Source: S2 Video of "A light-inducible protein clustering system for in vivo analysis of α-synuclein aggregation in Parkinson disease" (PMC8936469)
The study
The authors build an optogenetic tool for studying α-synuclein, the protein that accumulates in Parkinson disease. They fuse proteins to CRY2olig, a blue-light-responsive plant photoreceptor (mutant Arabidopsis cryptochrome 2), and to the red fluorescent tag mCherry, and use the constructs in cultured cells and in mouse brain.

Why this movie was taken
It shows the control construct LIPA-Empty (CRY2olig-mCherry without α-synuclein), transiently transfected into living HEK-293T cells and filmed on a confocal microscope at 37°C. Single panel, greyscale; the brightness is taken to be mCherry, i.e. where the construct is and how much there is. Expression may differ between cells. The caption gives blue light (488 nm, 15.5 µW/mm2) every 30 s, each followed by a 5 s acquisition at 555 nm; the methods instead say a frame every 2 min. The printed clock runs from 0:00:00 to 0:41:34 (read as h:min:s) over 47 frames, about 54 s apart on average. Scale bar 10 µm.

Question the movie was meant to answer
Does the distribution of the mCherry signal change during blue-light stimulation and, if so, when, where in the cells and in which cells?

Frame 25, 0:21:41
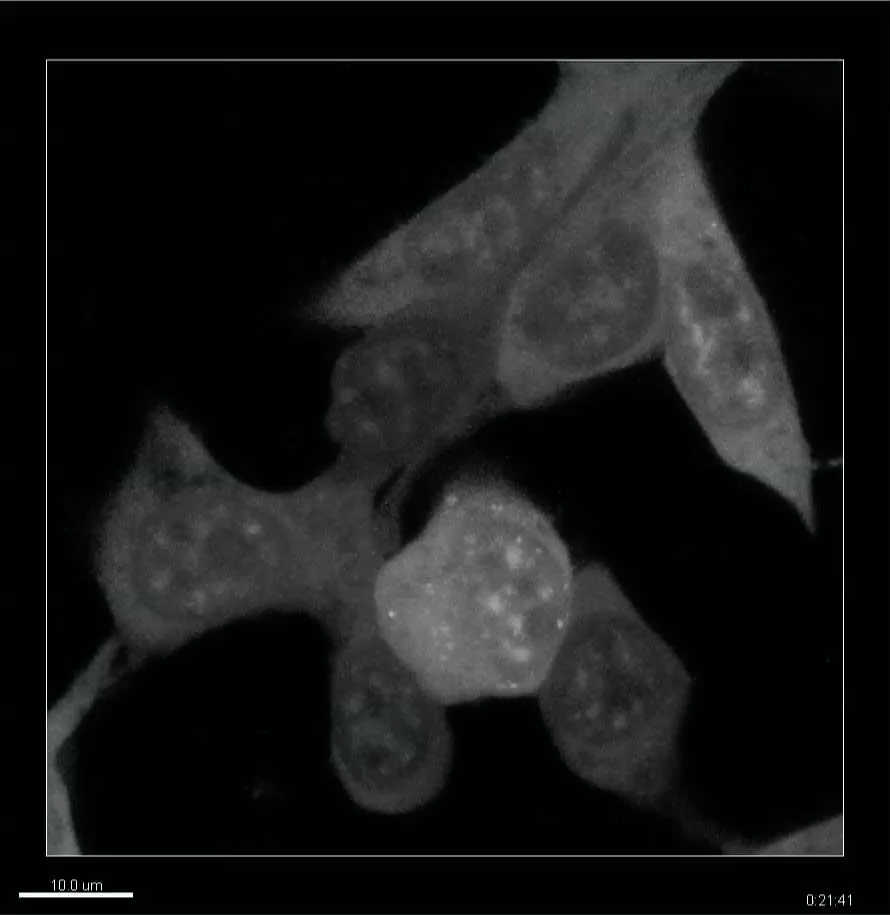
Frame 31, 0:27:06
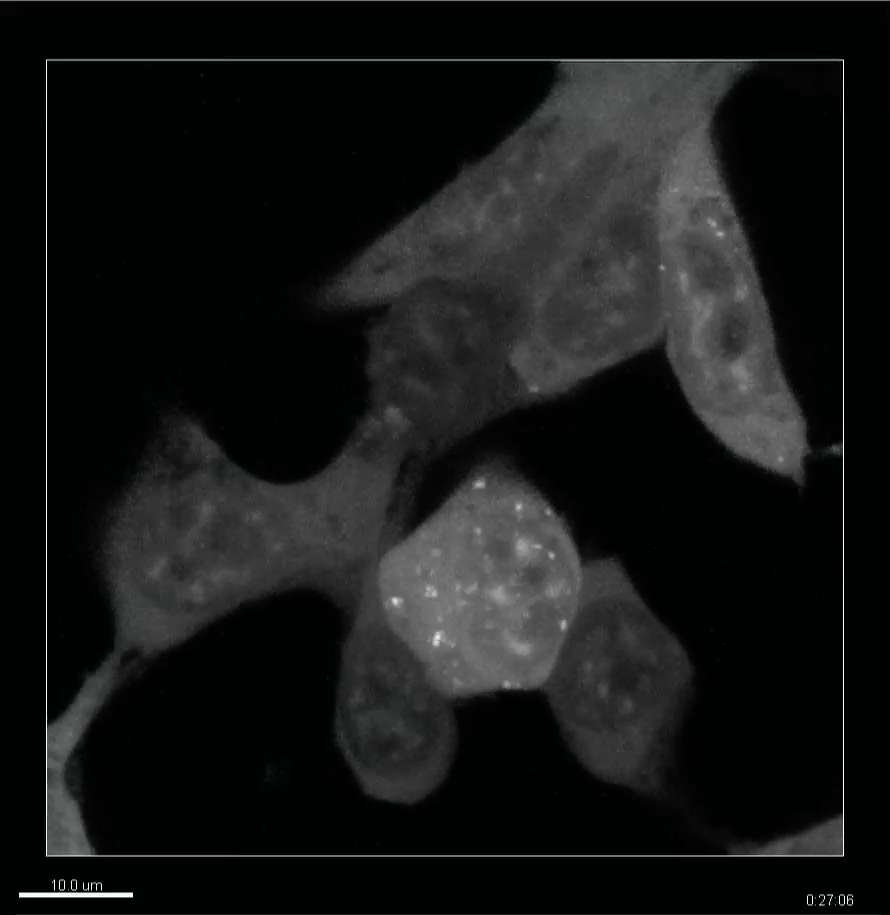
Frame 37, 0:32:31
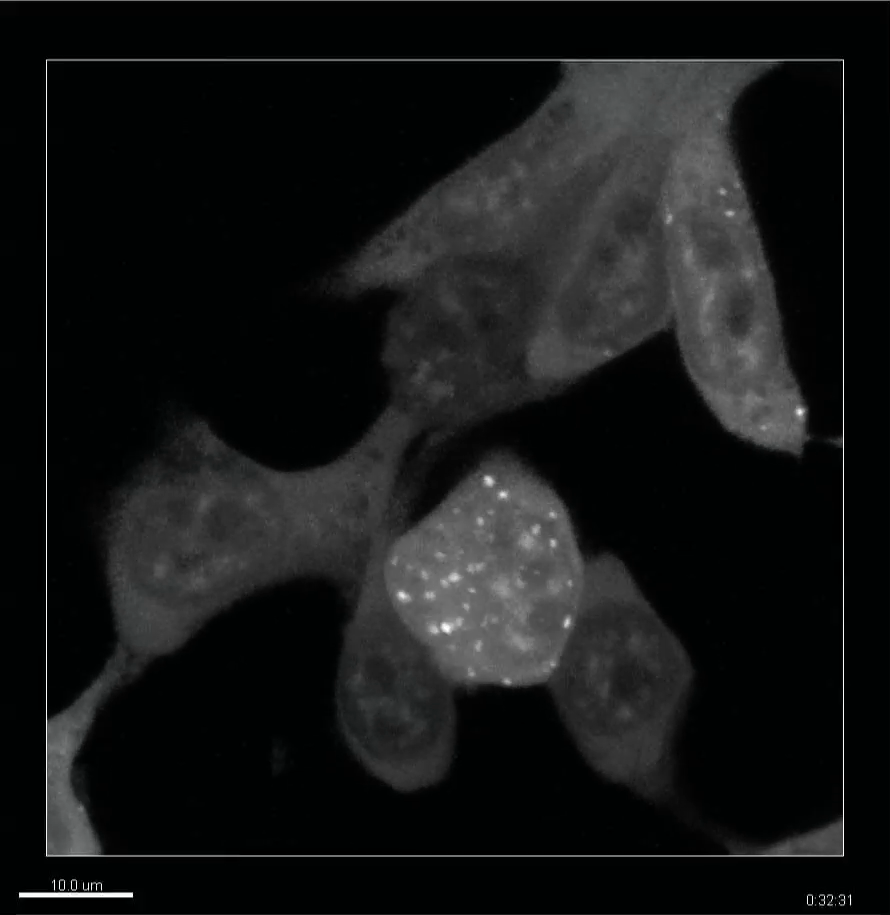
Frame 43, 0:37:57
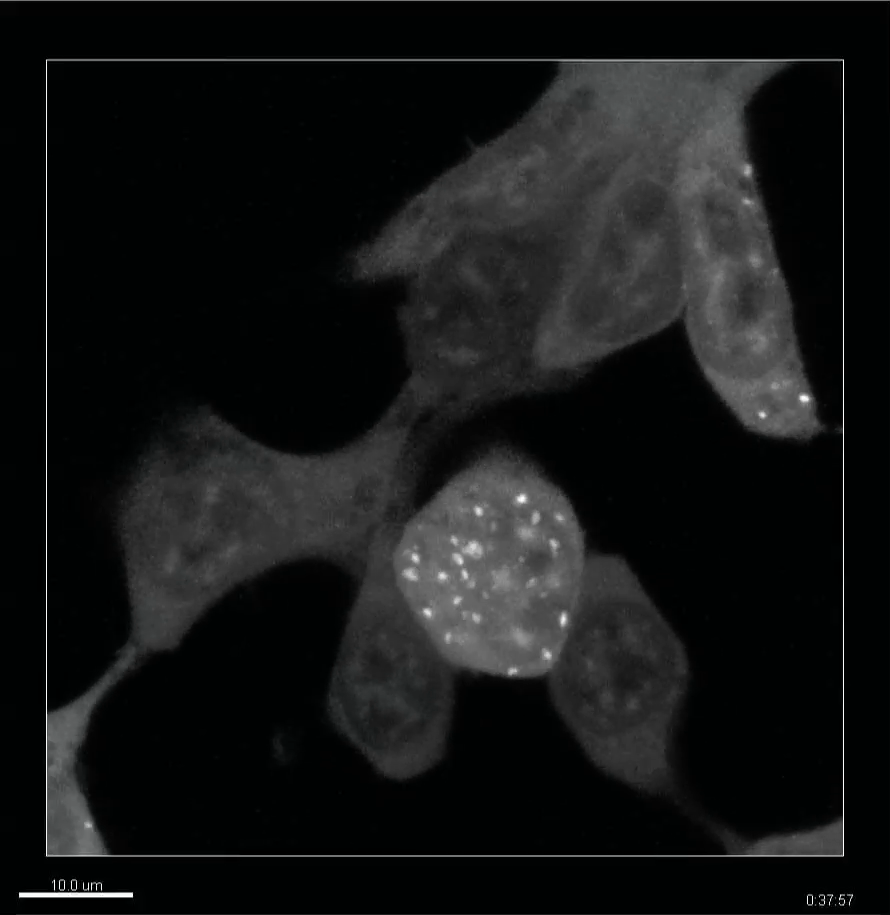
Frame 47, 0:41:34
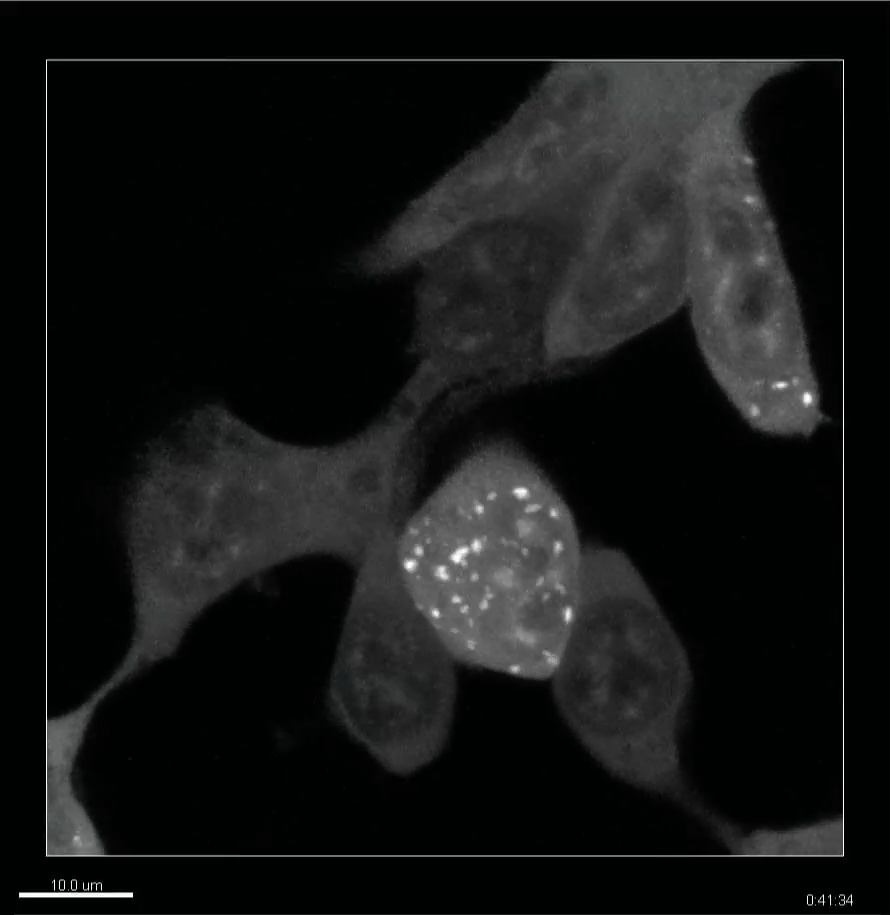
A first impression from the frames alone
The α-synuclein-free control forms cytoplasmic bodies after a lag of about 18 minutes. The frames show smooth cytoplasm (apart from a faint, brief pair of puncta at 0:14:27), then sharp puncta from 0:18:04 that multiply to about 0:32:31 and then grow and gather by 0:41:34. Light is repeated throughout, so a lag after a nuclear response that is complete by 0:01:48 is unexpected. Possible causes are slow nucleation above a concentration threshold, slow saturation of nuclear sites, or capture of oligomers by endosomes, lysosomes or autophagy. This matters for the tool: in strongly expressing cells, cytoplasmic bodies alone are not proof of α-synuclein aggregation, and timing may be the better discriminator. One cell carries most of the evidence.

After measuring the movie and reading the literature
Control protein clumps late in bright cells' cytoplasm
Even without α-synuclein, the light-sensitive tag gathers in the nucleus within two minutes of blue light and then, about 20 to 29 minutes in, forms growing clumps in the cytoplasm of two bright cells in the one field filmed, a sequence that the source paper itself mentions and in effect plots.

The protein filmed is a light-responsive clustering tag without α-synuclein, and it assembles twice. In the first image after light, 1.8 min, the nuclei turn patchy; in the central cell nuclear contrast goes from 1.15 to 1.42 and stays level to 16 min. Its cytoplasm stays smooth. In the left lobe there is at most one compact spot to 18.1 min, two at 19.9, thirteen at 28.9 and nineteen at 41.6, when bodies hold about 11% of lobe signal, up from 0.1% or less. The eye finds the first lasting dots at 18.1 min and a brief pair at 14.5. Half the frames are copies, so timing is good to about 108 s.

Late bodies appeared in two of four cells measured: the central one, and the right-hand one with sustained bodies from about 27 min. The left cell gained none. The upper-middle cell had only an intermittent spot, present from 1.8 min, and its brightness was not reliably sampled. One field and two cells suggest, but cannot establish, dependence on expression.

What is not tested comes first when judging cause. There is no dark control at this imaging rate, no z-stack, no marker at these times and no second control movie. The central cell shrinks and its nuclear rim blurs near onset, so focus cannot be wholly excluded, though bodies brighten for fifteen more minutes and a second cell follows separately. The nuclear-to-cytoplasm ratio also drifts down, which leaves saturation of nuclear sites open. With α-synuclein, foci are present in the first lit image; with ΔNAC none were seen by eye.

The paper already has the finding. Its Discussion says control aggregation may occur first in the nucleus and extend to the cytosol, citing this video; Fig 1H plots a rise, a dip near 14 min and a second rise. Immediate nuclear-speckle accumulation of CRY2olig and concentration-dependent clustering were published earlier.

Slow nucleation fits best, at about 0.6. Vesicle capture is disfavoured, because control rods at 12 h lack EEA1, LAMP1, LAMP2 and CD9. The link to those 12 h needles is inferred: bodies here are short and do not become more elongated.

One side point: in one S4A panel p62 signal runs along the control rods, whereas the text reports no marker colocalisation. Bleed-through and timing are unresolved. The warning that cytoplasmic bodies alone do not prove α-synuclein aggregation is sound, and is what this control already shows.

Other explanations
1. Focus or shape change reveals older bodies: about 0.1 as main cause. For: the central cell shrinks from 34.3k to 28.6k px and its nuclear rim blurs at 21-25 min, near onset. Against: bodies brighten for 15 more minutes at scattered sites, and a second cell follows later. A single plane cannot exclude it.
2. Capture by endosomes, lysosomes or exosomes: about 0.05. Against: 12 h LIPA-Empty rods lack EEA1, LAMP1, LAMP2 and CD9 (S6B). Untested at 20-40 min.
3. p62 or autophagy shaping the bodies: about 0.1. For: p62 signal runs along 12 h LIPA-Empty rods in one S4A panel, though the text denies marker colocalisation. Against: it may bind afterwards; bleed-through not excluded.
4. Saturation of nuclear sites: about 0.1. For: nuclear response plateaus before onset and nuclear/lobe median drifts down, 0.98 to about 0.9. Against: nuclear contrast does not fall and the drift is gradual and focus-confounded. Not excluded.
5. Light stress or mCherry aggregation: about 0.05. Against: dark LIPA-Empty cells show no inclusions and α-syn-mCherry forms none with light (S1C,D), at other light settings.
6. Duplicate frames, display or bleaching: excluded as cause (contrast normalised locally).

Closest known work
PMC8936469 (opened; source, nearest): same movie, nucleus first then cytosol, and a field-level delayed second rise. Left over: only per-compartment, per-cell timing in two cells.
PMC5482817 (opened, keyword passages): CRY2olig-mCherry in HeLa accumulates at once at speckle-like nuclear sites and also clusters in cytoplasm; rate and efficiency depend on concentration. Differs: the passages read give no 20-min cytoplasmic lag and no needles.
PMC8664570 (opened, keyword passages): uses CRY2olig; nothing relevant found.
PMC12661439 and PMC12221657 (abstract openings only, not opened): concentration-dependent CRY2 oligomers in HEK293T; later use of LIPA.
The original CRY2olig paper (Taslimi 2014) and the earlier LIPA paper (ref 12) were not found or opened.

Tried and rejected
Whole-field spot counts on the main and ΔNAC movies were dominated by edges and debris (55 and 90 spots before any light); useful only for S1. The first whole-cell detector mixed edges and nuclear foci with cytoplasm and was replaced by the left-lobe measure. Two runs gave no output. Several brightness patches in a check fell on background; a check repeated them, still without a trustworthy value for the upper-middle cell. My first draft said the two brightest fully visible cells respond in order of brightness; narrowed for that reason. Rod growth within the movie was tested by aspect ratio and not supported. Searches for CRY2olig rods, lag or threshold found no direct match.

